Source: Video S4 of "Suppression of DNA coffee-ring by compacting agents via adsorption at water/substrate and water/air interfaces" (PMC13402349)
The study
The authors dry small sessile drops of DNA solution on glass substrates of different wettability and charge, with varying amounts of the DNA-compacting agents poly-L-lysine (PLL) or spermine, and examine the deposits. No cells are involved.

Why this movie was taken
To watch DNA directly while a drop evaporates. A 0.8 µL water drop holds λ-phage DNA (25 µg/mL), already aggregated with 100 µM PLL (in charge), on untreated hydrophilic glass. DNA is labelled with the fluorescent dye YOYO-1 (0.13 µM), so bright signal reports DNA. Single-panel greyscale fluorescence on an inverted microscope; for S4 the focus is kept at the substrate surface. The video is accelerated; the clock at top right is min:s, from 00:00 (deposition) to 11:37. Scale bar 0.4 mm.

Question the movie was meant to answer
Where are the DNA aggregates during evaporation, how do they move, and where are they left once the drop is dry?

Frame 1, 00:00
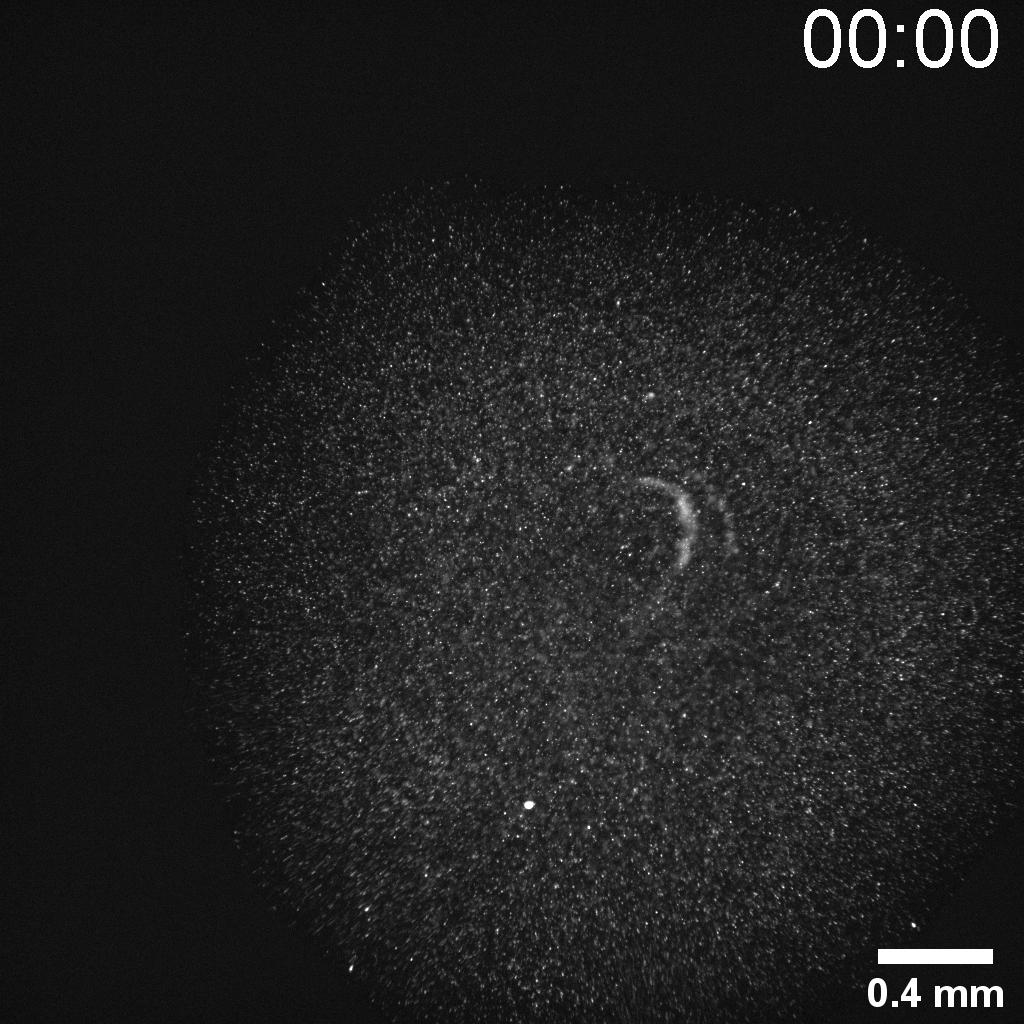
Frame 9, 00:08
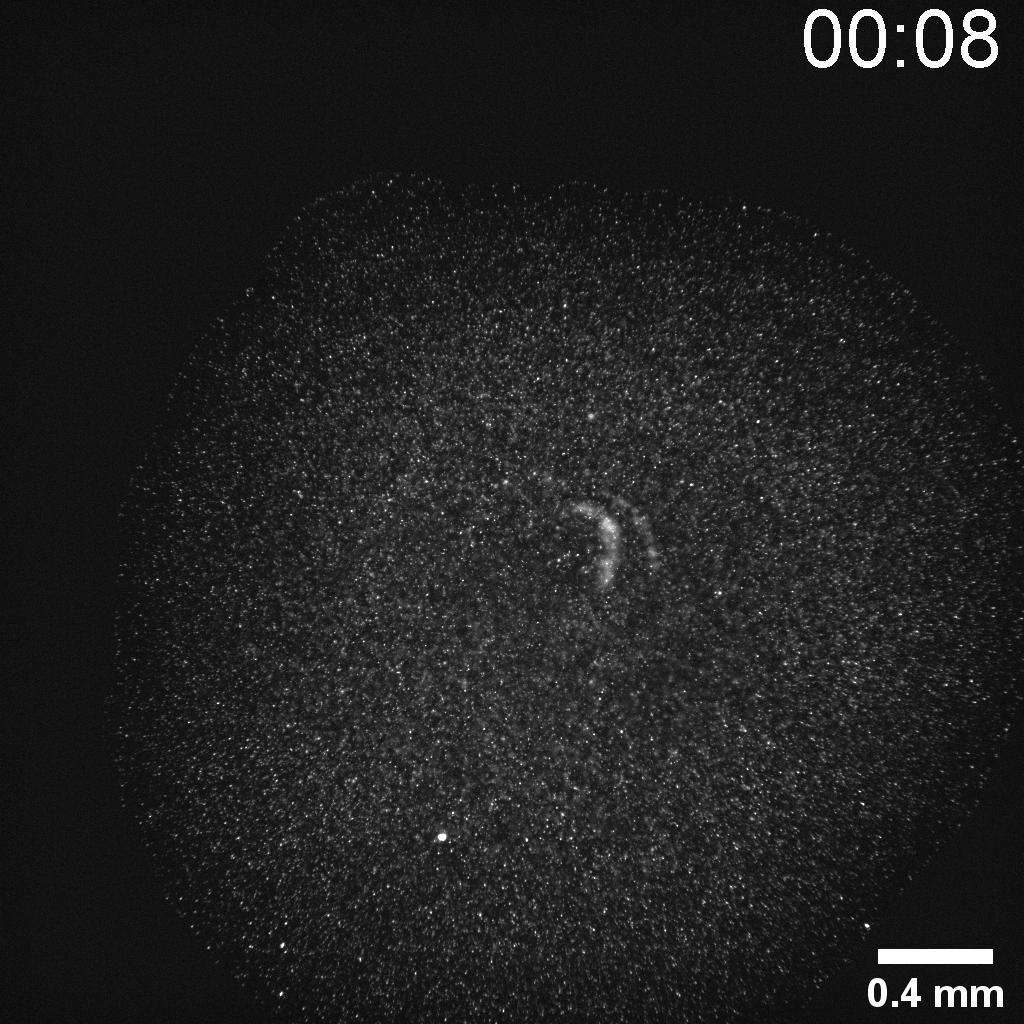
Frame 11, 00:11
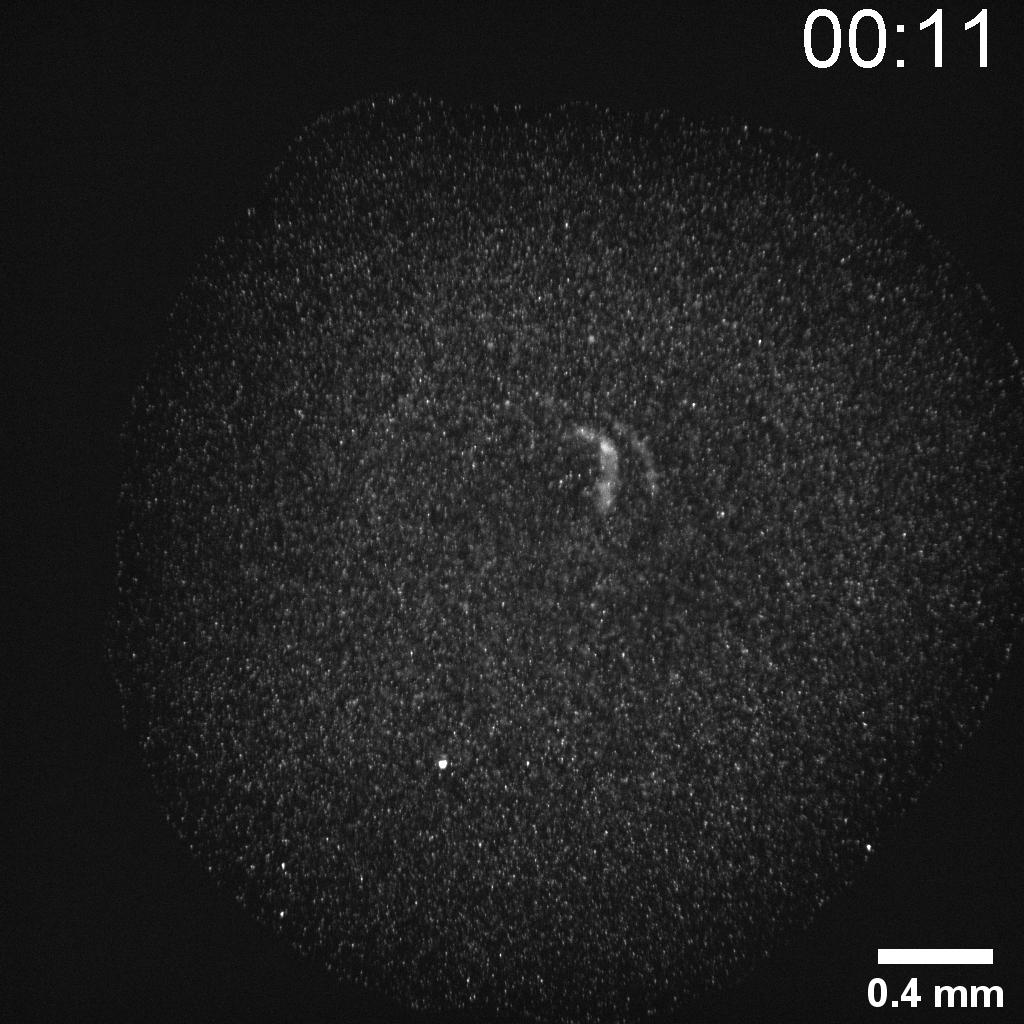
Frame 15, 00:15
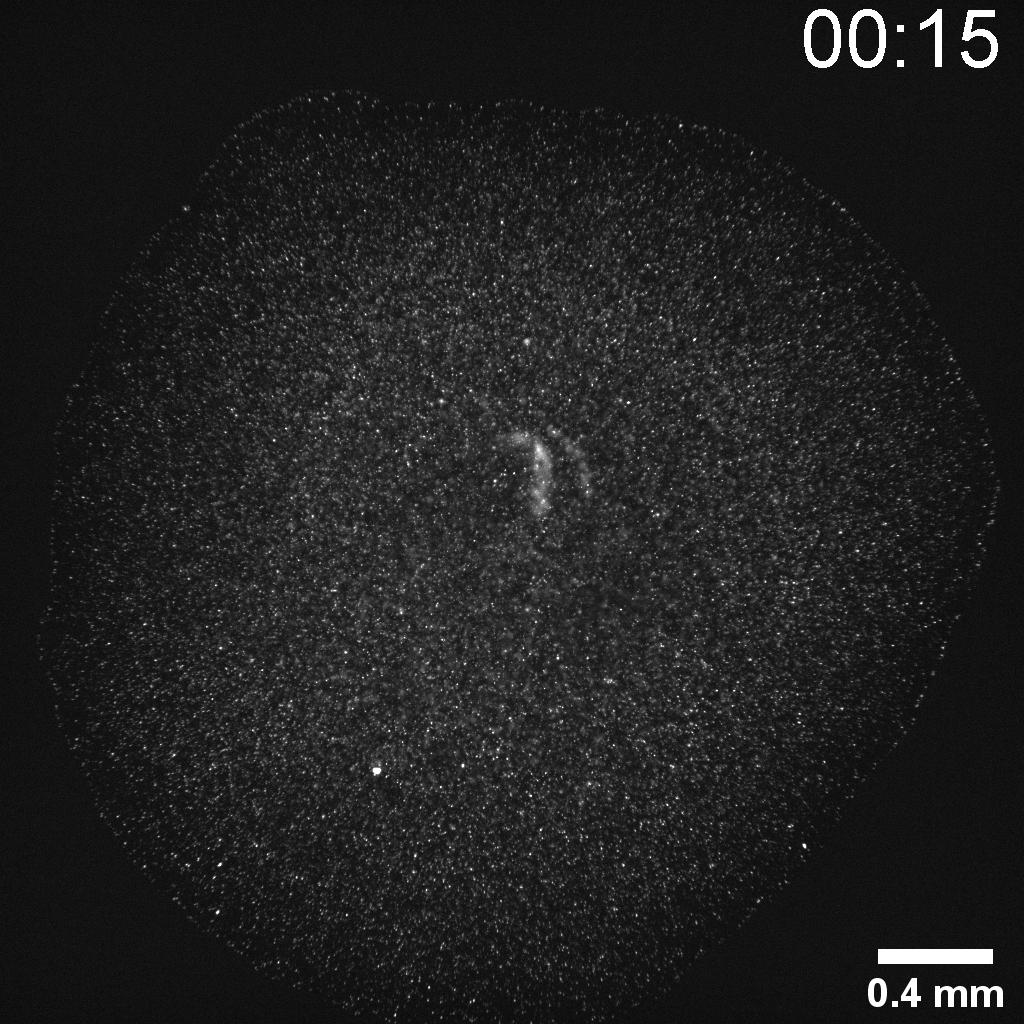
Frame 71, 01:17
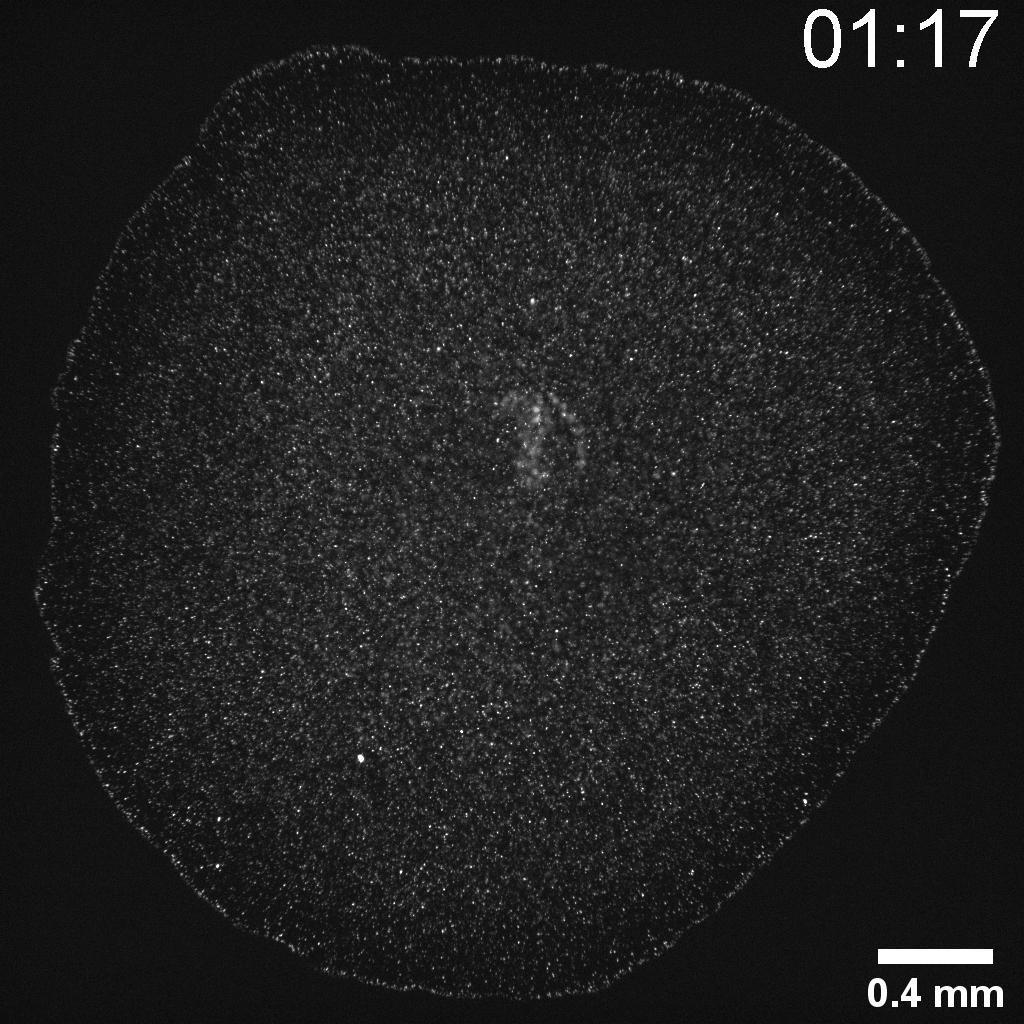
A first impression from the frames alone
The blur of the central patch seems to follow liquid depth, suggesting a DNA-PLL raft high in the liquid or at the air-water surface. Seen: the patch begins as smooth blurred arcs and slowly resolves into dots as the drop dries. At 07:11 the dots are sharp. At 07:17-07:57, after the liquid gathers into a smaller pool, they look blurred again although the patch has almost stopped, while fixed specks outside the pool and the large clump stay crisp. They sharpen again as the pool dries. Established: focus is kept at the glass, and a pinned drop thins as it evaporates. Inference: the patch moves away from the glass when the liquid deepens, so it did not settle early. A raft at the free surface would explain why it keeps its form, escapes adsorption for 10 min and drifts in ways the near-glass flow does not. Suspension in mid-liquid would fit the blur almost as well.

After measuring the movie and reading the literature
DNA clump patch rises when the water deepens
In one drying drop filmed with the focus fixed on the glass, a central patch of DNA clumps sharpens as the water thins, blurs again when the water gathers into a deeper pool (27 of 28 paired dots widen), and sharpens as the pool dries, so it sits above the glass, probably at or near the water surface, though its exact height was never imaged.

What cannot be tested here comes first: no z-stack exists, so surface and mid-liquid cannot be separated directly, and only one drop was filmed at fixed focus.

A drop of DNA aggregated with poly-L-lysine dries on hydrophilic glass while the microscope stays focused on the glass. A central patch of bright clumps starts as smooth arcs. The first reader saw its blur follow water depth. That is correct and measurable.

Patch dots narrow from about 2.3 px at 1 min to 0.95 px at 07:08, when the drop is a thin film. At 07:13 the film collapses into a pool about 0.9 mm in radius. Within seconds 27 of 28 paired dots are wider, medians 1.05 to 1.61 px, and an untracked detector gives the same jump. The dots sharpen to 1.09 px as the pool dries. Specks stuck to the glass do not follow, either outside the pool (0.93 to 0.98 px) or beneath it (0.66 to 0.70 px). They are not camera defects. Refocusing is excluded, and the patch moves too slowly for motion blur.

Blur proportional to depth fits the pinned phase and reaches zero at 7.4±0.2 min. My volume estimate has the water deepening from about 32 to 110 µm; the calibration then predicts 1.4-1.8 px against 1.50±0.07, or 1.2-2.2 px over wider assumptions, while no rise gives 0.94. So the patch is above the glass and rises when the liquid deepens. The free surface is the likeliest place, but mid-liquid suspension remains possible.

One part of the reader's argument fails. The patch does not keep a fixed form: over frames 141-393 its dots depart from uniform stretching by a median 6.9 px, some of it perhaps tracking error. A coherent raft is not shown. Nearby mobile dots move in roughly the same direction and widen slightly, from 0.75 to 0.88 px, though an earlier, cruder measurement showed no change.

The paper already reports the main conclusion, trapping of DNA aggregates at the water/air interface, and uses this movie for it in Fig 3B. It does not discuss the patch or its blur. Movie S3, focused at the apex, shows sharp interior dots inside a blurred rim, which agrees, but its focus was moved, so the cycle is untestable there. Interface capture (PMC4835725) and depth from defocus (PMC9536018) are known. What remains new is modest: a controlled blur measurement in one drop, and a hint that some DNA is high in the liquid within the first minute.

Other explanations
1. Suspended in mid-liquid at a roughly constant fraction of depth (about 20%). It fits the blur as well. Large aggregates should settle and be sheared by the flow, but the deformation measured leaves room for shear. Using the blur slope, the top of the liquid needs NA near 0.1, usual for a 2.5x lens (general knowledge; Methods give no NA), which only loosely favours the top.
2. Reversible loosening of the aggregates with no change of height (about 2%): would have to occur within seconds of pool formation.
3. Focus drift or refocusing (under 1%): fixed specks keep their width.
4. Motion blur after collapse (under 1%): too slow; it does explain the streaks in frame 395.
5. On the glass throughout (under 1%): the patch travels tens of pixels and blurs independently of glass specks.

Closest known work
NEAREST: PMC13402349 (source, opened): same movie and same interface conclusion. Left as new: the blur cycle of the central patch and its controls.
PMC4835725 (opened, passages): particles captured by the descending air-liquid interface, with particle islands at the apex; same kind of trapping, but colloids, set by drying rate, with the microscope following the surface.
PMC9536018 (opened, passages): particle cap and ring near the liquid-air interface by confocal, and depth from defocused particle images; the depth-from-blur method is known. Water-glycerol colloid drops, no DNA.
PMC9126951 and PMC5316993 (abstracts only): coffee-ring suppression by surface-active polymers or particle interactions at the interface.
My searches found no report of this blur cycle for DNA aggregates.

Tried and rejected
Single-dot tracking through 395-399 failed; replaced by tracking around 479 and by affine pairing of 391 with 405. First 'outside' specks gave no fits, probably the scale bar; redone. Hot pixels rejected. Clump width unusable. First measurement of other mobile dots showed no trend (0.85 px at 393, 0.79 at 401); after removing static material it showed a small widening (0.75 to 0.87-0.88), from a detector still prone to noise. Co-motion: with static specks left in, they dominate; with them removed, neighbours peak at (2,-1) px and the patch at (3,-2) at 409-458, (3,-1) against (5,-3) at 485-526, and only a weak moving peak (5,-6) against (5,-7) at 373-388, where the main peak is still static. Rigid or uniformly stretching raft: not supported. S3 could not serve as a focus-up test, as the direction of its focus change at frames 145-149 is unknown.

